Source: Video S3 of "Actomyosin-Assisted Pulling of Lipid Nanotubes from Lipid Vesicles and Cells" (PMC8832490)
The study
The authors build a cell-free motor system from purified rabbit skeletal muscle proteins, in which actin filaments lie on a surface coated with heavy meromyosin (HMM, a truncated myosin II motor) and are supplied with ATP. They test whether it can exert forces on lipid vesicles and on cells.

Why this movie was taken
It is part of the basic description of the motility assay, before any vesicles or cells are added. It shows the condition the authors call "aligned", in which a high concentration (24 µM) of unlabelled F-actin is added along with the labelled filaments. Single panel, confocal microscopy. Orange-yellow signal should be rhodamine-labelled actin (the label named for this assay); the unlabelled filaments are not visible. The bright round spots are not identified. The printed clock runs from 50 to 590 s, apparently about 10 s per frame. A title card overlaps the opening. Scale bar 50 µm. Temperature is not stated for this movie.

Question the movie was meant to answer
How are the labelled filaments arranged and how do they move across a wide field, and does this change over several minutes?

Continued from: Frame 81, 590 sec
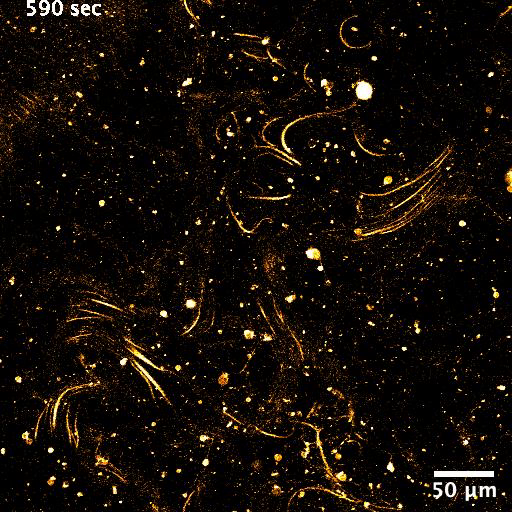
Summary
HMM heads on the surface hydrolyse ATP and push actin filaments along their own length, in this type of assay pointed end leading. At 50-80 s, rhodamine-actin already forms locally parallel streaks, one gliding at about 2 µm/s. Groups of strands then travel together and turn together, probably steered by collisions within the dense unlabelled actin, which cannot be seen. From 190 to 340 s, a left-hand array arches, straightens and crosses toward the centre, while another stream turns up and over a wide bend in the upper field. From 370 to 480 s, the array turns down and then left, and a right-hand stream forms a clockwise bend. By 590 s, strands at the left run down out of a shared U-turn. Small rings, kinks and swirls form and open throughout, some bundles fray or split, and one at lower right stays in place from about 320 s. Tracked speeds fall unevenly, from about 1.4-2 µm/s early to about 0.4-1 µm/s at the end.

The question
The movie answers this partly. Labelled filaments form separate streams of parallel, curving strands, tens to over 100 µm long, that glide along their length. Neighbouring streams head in different, sometimes opposite directions, and no field-wide heading appears (220, 340, 480 and 590 s). The arrangement changes continually: streams turn, merge, split and fade, and followers often, but not always, repeat the leaders' turn (250-340 s; 530-590 s). The most durable stream, the left-hand array, stays recognisable for about six minutes along a winding route of some 400 µm. Local alignment therefore persists while its position and direction do not, and movement slows. The movie cannot show whether unlabelled actin shares this order, what polarity individual filaments have, or whether 24 µM actin causes the alignment. The study's separate, far more magnified movie of its "random" condition shows short filaments at all angles, which fits a role for crowding but is not a matched control.

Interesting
1. Gliding slows roughly twofold, then levels off. The left array's tails move at about 1.5 µm/s at 230-310 s, 1.15 µm/s near 400 s and 0.75-0.8 µm/s from about 470 s to the end. ATP depletion with ADP build-up, motor damage or crowding could cause it. In another HMM assay, speed hardly fell within 30 min even in open chambers (PMC11445438), so nine minutes is early for ordinary ageing, although dense actin may use ATP faster. I am fairly sure of the slowing and unsure of the cause. Adding an ATP-regenerating system, or fresh ATP late, would test the fuel explanation.

2. Turning sense is not fixed: the left array turns clockwise (220 s), anticlockwise (310 s), then clockwise again (370 s). Collective steering may override any intrinsic filament curvature. I am confident of the reversals, less so of the mechanism. Labelling the background actin in a second colour and varying its density would test it.

3. A thick lower-right bundle holds its place from about 320 s, growing brighter until about 420 s while neighbours glide, and one beside the large round body lengthens with its rear fixed (560-590 s). Mixed polarity, sliding filaments or trapping by inactive heads are possible; confidence is low. Polarity-marked filaments, and removing or blocking ATP-insensitive heads beforehand, would separate these.

